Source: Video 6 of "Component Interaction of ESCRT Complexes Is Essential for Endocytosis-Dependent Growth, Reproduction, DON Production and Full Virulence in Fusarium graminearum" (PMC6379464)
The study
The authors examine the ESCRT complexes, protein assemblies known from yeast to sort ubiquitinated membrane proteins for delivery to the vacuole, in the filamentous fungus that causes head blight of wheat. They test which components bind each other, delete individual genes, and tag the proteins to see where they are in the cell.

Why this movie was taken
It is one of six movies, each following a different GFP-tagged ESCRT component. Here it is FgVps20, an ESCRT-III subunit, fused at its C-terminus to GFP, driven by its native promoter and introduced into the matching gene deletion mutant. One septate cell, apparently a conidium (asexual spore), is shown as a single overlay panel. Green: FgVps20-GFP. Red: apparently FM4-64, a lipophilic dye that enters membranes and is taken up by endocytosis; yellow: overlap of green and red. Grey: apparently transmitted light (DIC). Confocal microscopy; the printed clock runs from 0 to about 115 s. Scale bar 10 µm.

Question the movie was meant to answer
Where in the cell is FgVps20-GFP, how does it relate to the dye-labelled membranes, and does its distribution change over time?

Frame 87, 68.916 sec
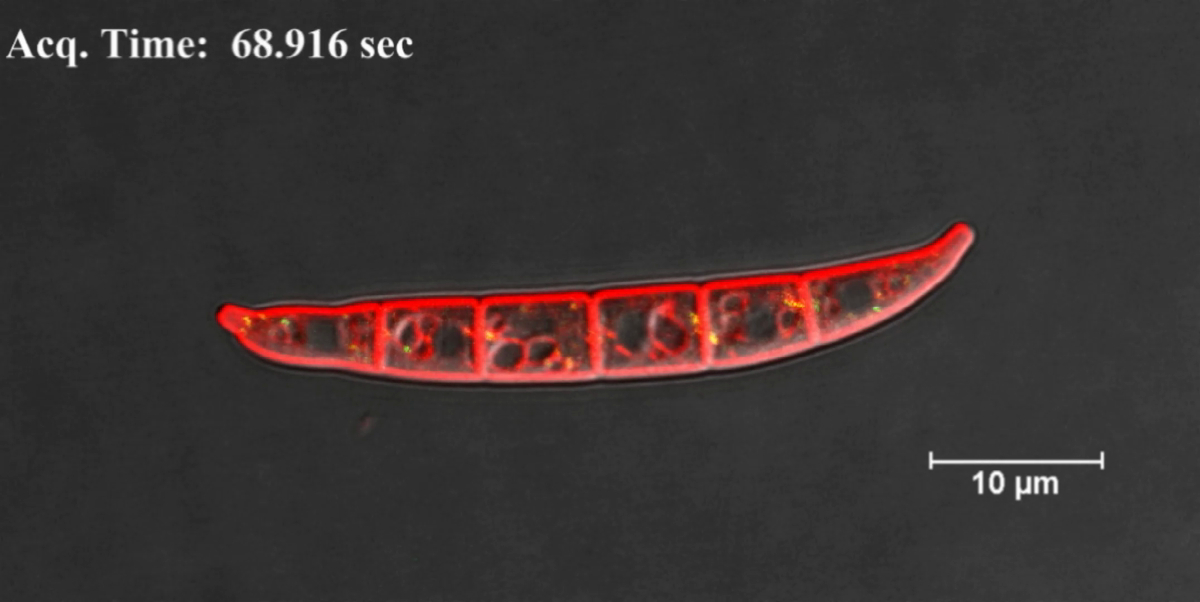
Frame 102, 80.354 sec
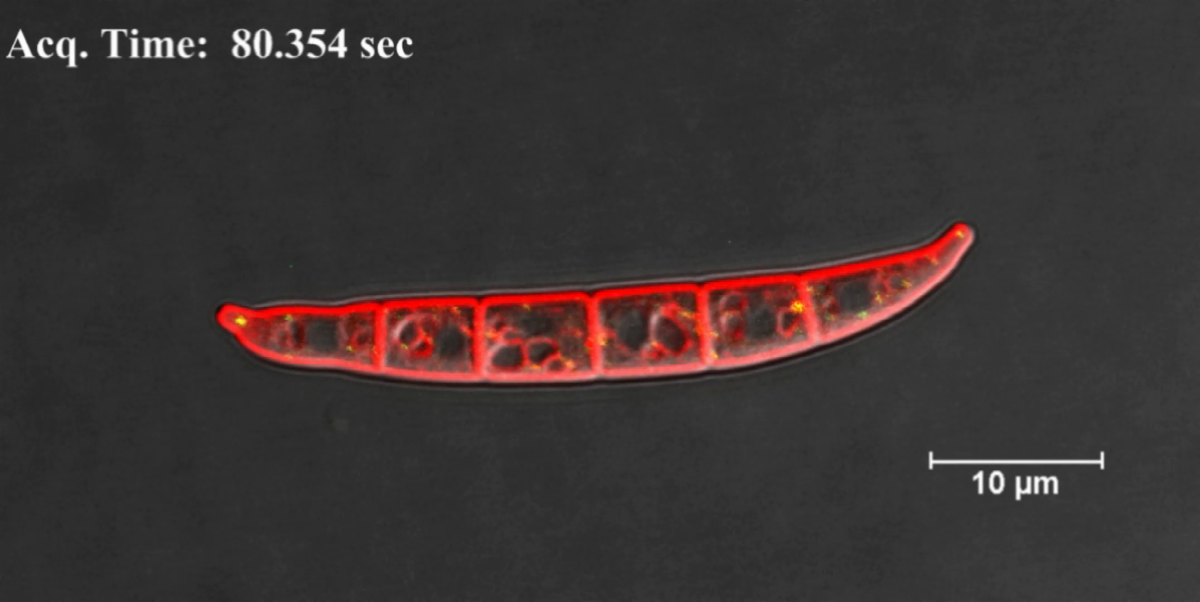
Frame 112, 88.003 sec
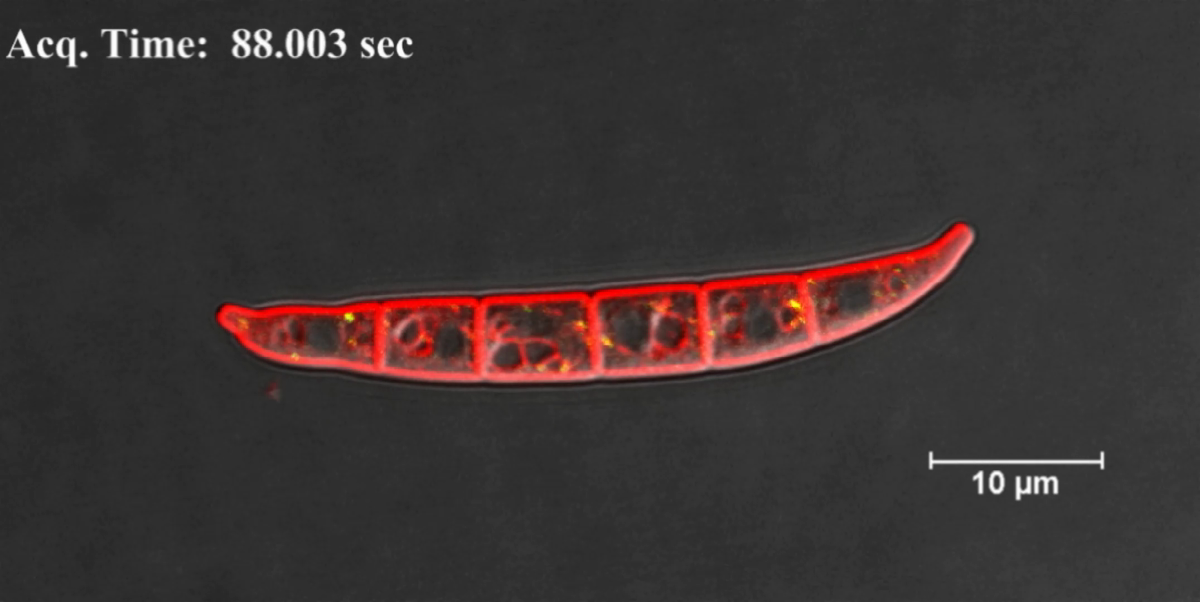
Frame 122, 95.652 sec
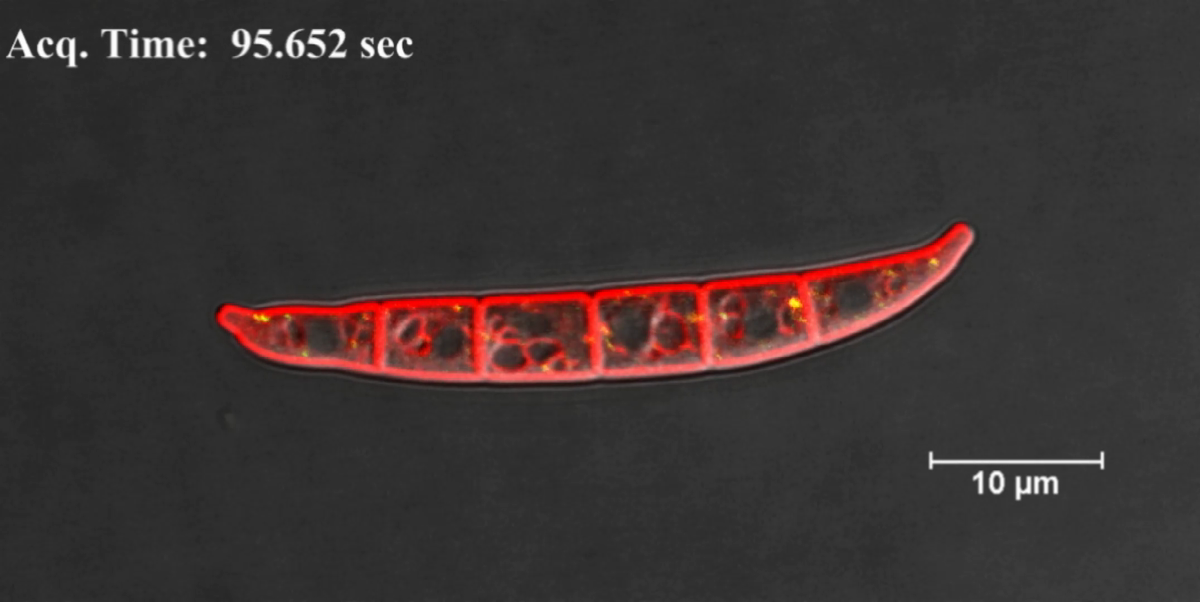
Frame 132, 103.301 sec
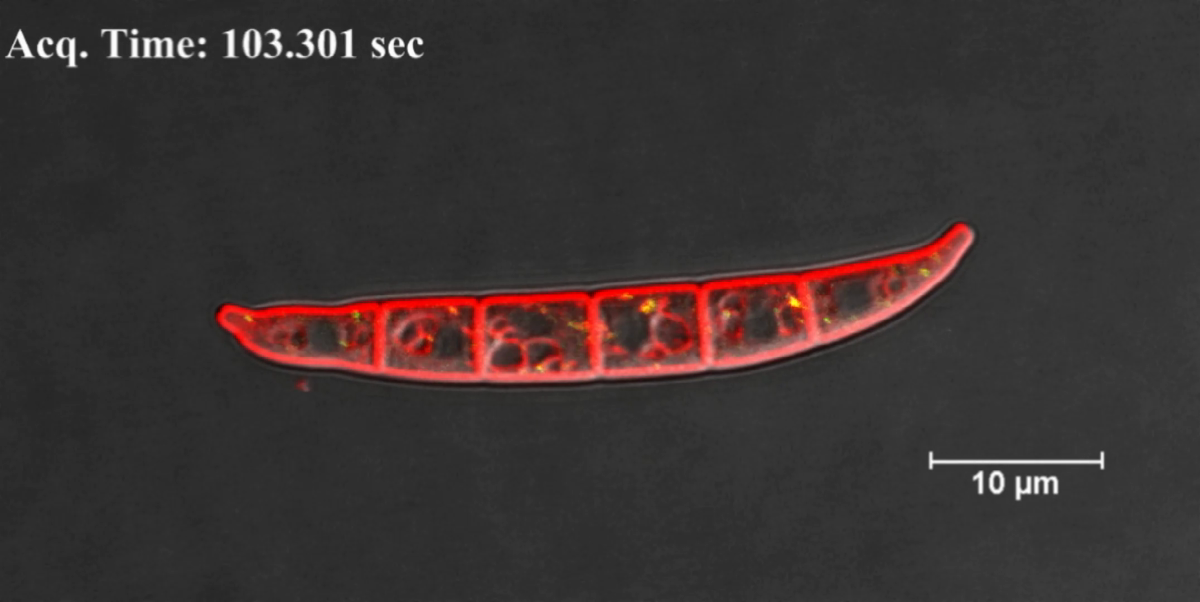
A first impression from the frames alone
Scattered Vps20 endosomes condense into one long-lived, bright, double-labelled cluster, then loosen. Frames: loose FgVps20-GFP and dye-positive puncta near this small vacuole become a compact cluster from about 72.7 s. It spreads along the ring at about 84-88 s, is most compact and bright at 91.8-99.5 s, and loosens by 114.8 s, about 46 s in all. Most other gatherings last one or two 3.8 s samples. GFP and dye gather together, so this looks like membrane collecting rather than Vps20 binding a fixed membrane. The small vacuole keeps its outline and gains no obvious luminal GFP. Inference: the gather-compact-loosen sequence could be a reversible pre-fusion hub, homotypic tethering of late endosomes, a vacuole contact site, or a cytoplasmic pocket where endosomes are trapped. Loosening without visible fusion fits reversible tethering or trapping better than committed delivery. Identity of the endosomes across samples is not established.

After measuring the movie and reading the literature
A bright endosome cluster lingers beside a vacuole
In one compartment of one spore, spots carrying a membrane-sorting protein give one bright blob that sits beside a small dye-ringed body, probably a vacuole, for about 30 seconds; similar lasting spots occur in four of the paper's five other movies, and such endosome clusters are already described in other fungi.

What cannot be said comes first. The cluster's loosening is not established: it is one acquisition of 31, the last, and a comparable cluster in V4 dims as sharply three times and recovers one sample later. No z-stack, vacuole marker, photobleaching or mutant exists here, so identity and mechanism are untested.

What is seen is one cluster in one cell. FgVps20, an ESCRT-III subunit expected on late endosomes, makes a compact dye-positive spot of about 0.4 µm2 that stays beside a small dye-ringed body in ten of ten samples, 80.3 to 110.9 s, with 1.5 to 2 times the GFP of the brightest early visitor to that ring. It is the longest of 47 tracks in this movie. Neither the dye in the compartment nor the GFP in other compartments changes in step, and green-only puncta argue against bleed-through.

It did not condense on the ring. Puncta along the upper edge at 57-65 s precede a compact spot by 72.7 s, which is 0.9 µm away at 76.5 s and at the ring by 80.3 s. Linking those samples is inference. GFP elsewhere falls by only half of what the spot gains, so other planes or extra Vps20-GFP must contribute. Dye is clipped and cannot decide.

The event is ordinary. Bright persistent clusters occur in three of five other movies, carrying FgVps23, FgVps25 or FgVps36; at a lower threshold 14 of the 15 tracks lasting ten or more samples are in other movies. FgVps28 has none. In V5 puncta become one body, and in V1 a cluster splits into lobes and re-compacts, which suggests groups of endosomes. Spots near dyed walls dwell slightly longer (2.49 against 1.97 samples), and brighter spots are tracked longer; trapping and detection bias therefore explain part of the effect.

In the source paper, the text reports mobile puncta adjacent to vacuoles. Fig. 7 appears to show this conidium before the cluster, Supplementary Fig. 3 shows uncommented clumps, and Fig. 2 shows FM4-64 blobs beside vacuoles when ESCRT genes are deleted, so a partly impaired tag is a live rival. The nearest known result is the yeast finding that bright persistent perivacuolar ESCRT-III objects are small clusters of MVBs; Aspergillus Vps32-GFP aggregates at vacuoles are similar.

Most likely this is a perivacuolar late-endosome cluster arriving and lodging. All that is new is one time course of it in a Fusarium conidium.

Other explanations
Probabilities overlap because some causes can act together.

1. Passive trapping against septum or wall (about 40%, compatible with the best explanation). Partial gap test over six movies: tracks within 0.58 µm of strongly dyed wall or septum last 2.49 samples (n=223) against 1.97 farther away (n=205), p=0.003; tracks are not independent. Against: two of the longest tracks (V1 18, V5 23 samples) lie far from the mask; for starting intensities of 3-5k near and far are equal (2.71, 2.84); V6 was compact before arriving. A gap away from vacuoles was not isolated.

2. Brightness bias: brighter objects stay above threshold longer (rho 0.30). Likely explains part of the contrast with 'most gatherings last one or two samples' (about 50% as a contributor).

3. Focus or z-movement: about 25% as a major contributor to the brightening, about 50% for the final dimming. Against it as the whole cause: compartment dye ratio 0.99, other compartments' GFP 0.92, p=0.48.

4. Extra or retained Vps20-GFP, or an ESCRT-impaired body from a partly functional tag (about 25%). For: Aspergillus Vps32-GFP fails to dissociate; ESCRT mutants, including the vps20 deletion, accumulate FM4-64 blobs by vacuoles. Against: ring-like bodies are stained here, as in wild type, and ESCRT-I/II tags do the same.

5. Active reversible pre-fusion hub (about 10%). V1 re-compaction is the only hint, 1 cluster.

6. Frame repeats, drift, bleed-through: under 5%.

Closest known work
Nearest: PMC5665648 (opened by keyword; yeast). Same: persistent, bright, non-diffraction-limited perivacuolar ESCRT-III/Vps4 objects, shown by correlative EM to be pairs or small clusters of MVBs, with modal maximum accumulation 4-5 times that of peripheral objects. Differs: yeast; Snf7, Vps24 and Vps4; no arrival of a cluster in the passages read.

PMC2884189 (opened by keyword; Aspergillus nidulans). Same: FM4-64-positive static Vps32-GFP aggregates at vacuoles, often at junctions between them, plus motile endosomes. Differs: hyphae, Vps32; aggregates grow with overexpression.

PMC6379464 (source, opened): same material, mobile puncta only.

Left as new: one time course of a compact FgVps20-GFP body arriving and staying beside a ring in a Fusarium conidium.

Seen in search results only, not opened: PMC10441910, PMC4674805, PMC6527245.

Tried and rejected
Frame repeats and drift: not the cause. Bleed-through as sole cause: rejected. Global staining or brightness change: not seen. Conservation of in-plane GFP: not met. Ring size by lumen thresholding: unusable, area jumps 0-644 px, so 'keeps its outline' is visual only. Unique to Vps20 or to this cell: rejected. Dispersal at 114.8 s: rejected as evidence, because V4 shows one-sample dips with recovery. My own earlier wording that the V1 cluster lasts 'as long or longer' was too strong: at the highest threshold it has 8 samples against 9 here. Track counts depend on threshold, and intensities are not calibrated between movies.

